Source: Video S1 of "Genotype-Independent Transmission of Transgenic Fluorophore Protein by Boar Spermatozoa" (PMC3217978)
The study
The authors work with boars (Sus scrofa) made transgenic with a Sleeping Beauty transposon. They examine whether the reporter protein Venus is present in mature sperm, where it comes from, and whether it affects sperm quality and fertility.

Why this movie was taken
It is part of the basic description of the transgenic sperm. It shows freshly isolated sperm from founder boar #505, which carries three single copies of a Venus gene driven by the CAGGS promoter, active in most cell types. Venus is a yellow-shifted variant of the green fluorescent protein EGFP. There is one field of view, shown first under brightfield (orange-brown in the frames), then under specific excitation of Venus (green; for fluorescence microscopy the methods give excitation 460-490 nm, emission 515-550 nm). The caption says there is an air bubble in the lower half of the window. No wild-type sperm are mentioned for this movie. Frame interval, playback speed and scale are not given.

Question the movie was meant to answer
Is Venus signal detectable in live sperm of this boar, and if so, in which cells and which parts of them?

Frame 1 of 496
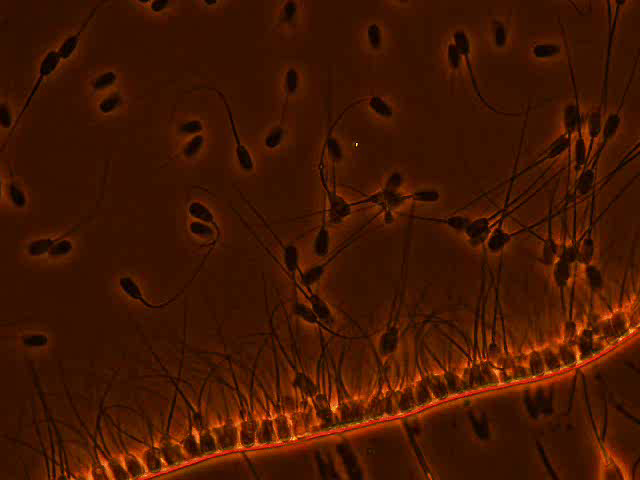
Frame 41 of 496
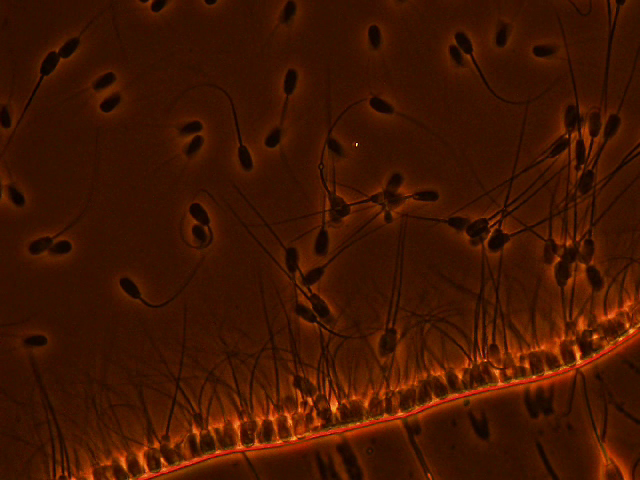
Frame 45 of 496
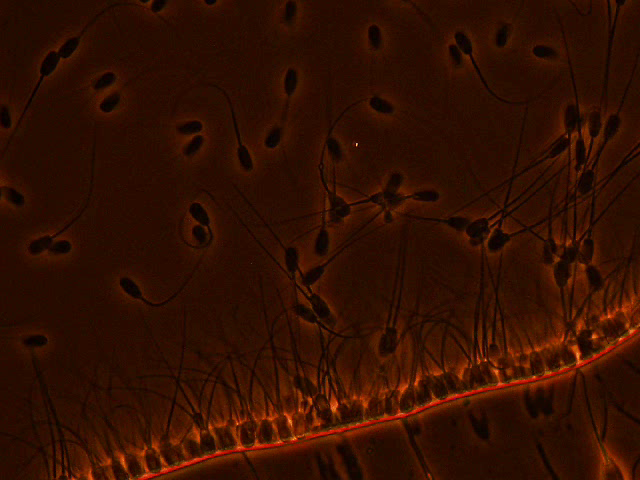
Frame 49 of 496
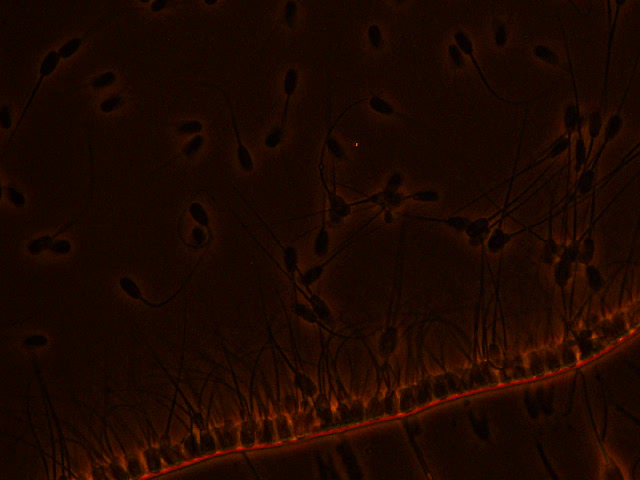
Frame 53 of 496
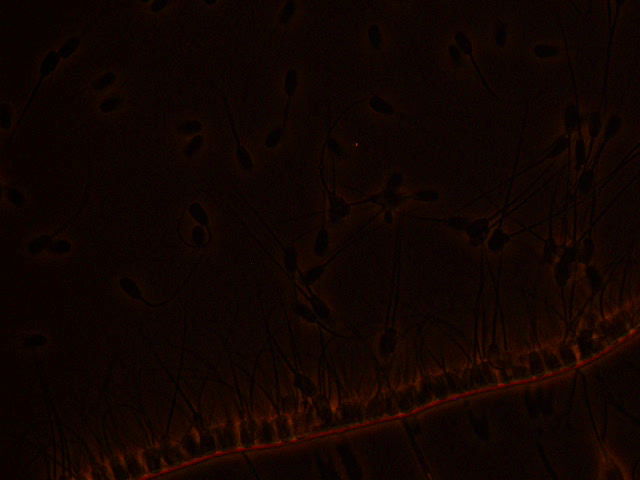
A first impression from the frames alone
Droplet-like bodies, clumping and stillness occur in the same cells. In brightfield the clumped sperm have straight, nearly still tails. In fluorescence the compact bright bodies sit mostly at the head-tail junctions of these cells. Traceable lone beating sperm show neck and tail signal but rarely such a body. Retained cytoplasmic droplets mark incomplete epididymal maturation (established). The movie suggests that immature sperm select themselves into head-to-head clumps, perhaps through an immature head surface (inference). If so, Venus would work as a live droplet marker showing which cells agglutinate.

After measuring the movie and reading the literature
Clumped boar sperm carry bright neck droplets
In one field of glowing boar sperm, 19 of 23 scored clumped cells carry a very bright blob at the neck and 0 of 22 separately scored cells do, but the movie cannot tell whether the blob, cell death or entanglement goes with the clumping.

What cannot be settled comes first. There is one movie, one field and no viability dye, DIC or blinded scoring of these cells, so cause is untested.

What is seen is an association. In this field from boar #505, 19 of 23 hand-scored clumped cells carry a compact, very bright body at the neck; 0 of 22 scored open-field cells do. In frame 69 the two groups do not overlap in brightness, median 59 against 6. Nor is it a focus effect. By clump the counts are 5/5, 5/5, 5/6, 3/4, 1/1 and 0/2, so six groups, not 23 independent cells, carry the evidence. Some bodies could not be assigned to a head.

Stillness holds less firmly. My first motion score depended on tail contrast, and raw variation did not differ between groups. With a frame-to-frame pattern correlation, body cells with enough contrast are still in brightfield (16/16) and mostly so in fluorescence (15/17), against 1 of 9 measurable lone cells in fluorescence. In brightfield only four lone tails could be measured, and three passed the same threshold, though their median was lower. Within clumps, bodyless cells are just as still in 3 of 4. Stillness therefore goes with being in a clump at least as much as with the body.

The body is most likely a retained proximal cytoplasmic droplet: it sits at the head-tail junction and sometimes matches a dark knob in phase. Figure S1 shows the same bead with a dark head; the authors read it as fresh sperm whose Venus later moves to the postacrosomal sheath. Here mid-head signal fell in all five bead cells measured, so no transfer was seen, although bleaching and a short film limit that test.

The claim that immature sperm select themselves head-to-head is not supported. Three bodyless pairs appear joined at the heads, two body-bearing cells hang at the bubble outside clumps, and many straight tails run taut between groups, so entanglement is a serious rival. Leaky or dead cells would also be dark-headed and still.

The paper returned no passage on sperm droplets or clumps and states that no intensity difference was found between sperm; its flow cytometry excluded membrane-damaged cells. The nearest opened paper, PMC9759538, links droplets to slower movement in single boar sperm. What remains new is only the droplet-clump association in one field.

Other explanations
1. DEAD OR LEAKY CELLS (about 35% as main cause of stillness and clumping; compatible with droplets). Heads of 5 clear body cells are dark where 14 lone heads show the postacrosomal signal. Damaged cells could lose soluble Venus and stick. Against: proximal-droplet boar sperm were slightly less often non-viable in a single-cell study. No dye here.
2. TETHERING (about 30% as main cause of straight, still tails). In BF many tails run taut between groups of heads or from the bubble to a clump, so many joins do not look head-to-head. Bodyless clumped cells being still (3 of 4) supports this. Against: (166,434) and (193,413) look untethered and still; both n=1 each.
3. POSITION (about 10%). Clumps lie near the bubble. Against: 9 lone cells at x>=289 have no body, though most lie higher in the field.
4. VENUS RELOCATION, the authors' reading (about 5%): bead cells are fresh and Venus later moves to the sheath. Against: mid-head signal fell in 5 of 5 bead cells over the film (e.g. 13.2 to 9.4), with no gain. The film may be too short and bleaching acts the same way.
5. ARTEFACT OR AUTOFLUORESCENCE (<5%). Wild-type sperm is dark in Fig. 1E, one cell. The bleaching test was uninformative.

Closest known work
Nearest: PMC9759538 (opened): droplet-bearing boar sperm are under-represented among fast linear swimmers; proximal-droplet sperm not less viable. Same: single-cell droplet/motility link. Left as new: only the within-field droplet/clump association, since no passage there matched agglutination.
PMC3217978 (opened; source): same neck bead in Fig. S1; no link to clumps.
PMC11911929 (opened): rosette-type, non-mobile boar agglutinates linked to surface sulfhydryl oxidation and capacitation; no droplet match.
PMC8465936 (opened): droplet-rich boar semen responds less to bicarbonate; motility and viability unchanged; no agglutination passage seen.
PMC9598426 (opened): droplets and litter size; no match for agglutination.
PMC3292455 (opened): proximal droplets in bulls, poorer membrane integrity, motility unchanged.
PMC3899982 (opened): same boars, sperm 'uniformly Venus-positive'; no droplet passage returned.
Epididymal antiagglutinin work in boars: memory only, not retrieved.

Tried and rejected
Temporal/spatial SD as a motion score: withdrawn as main evidence because raw temporal SD does not differ; my first report's 'six times lower movement' is retracted, and the four noisiest body cells it left out are now included. Automatic tail-angle SD: noisy where tails cross. Focus as the reason lone cells lack bodies: rejected. Drift: rejected. Bleaching to exclude autofluorescence: uninformative, beads saturate. Bead-to-sheath transfer: measured in 5 bead cells, mid-head signal fell in all. Fluorescence variation near the bubble: contaminated by overlapping tails. First spot-detection run failed at an edge pixel and was rerun.

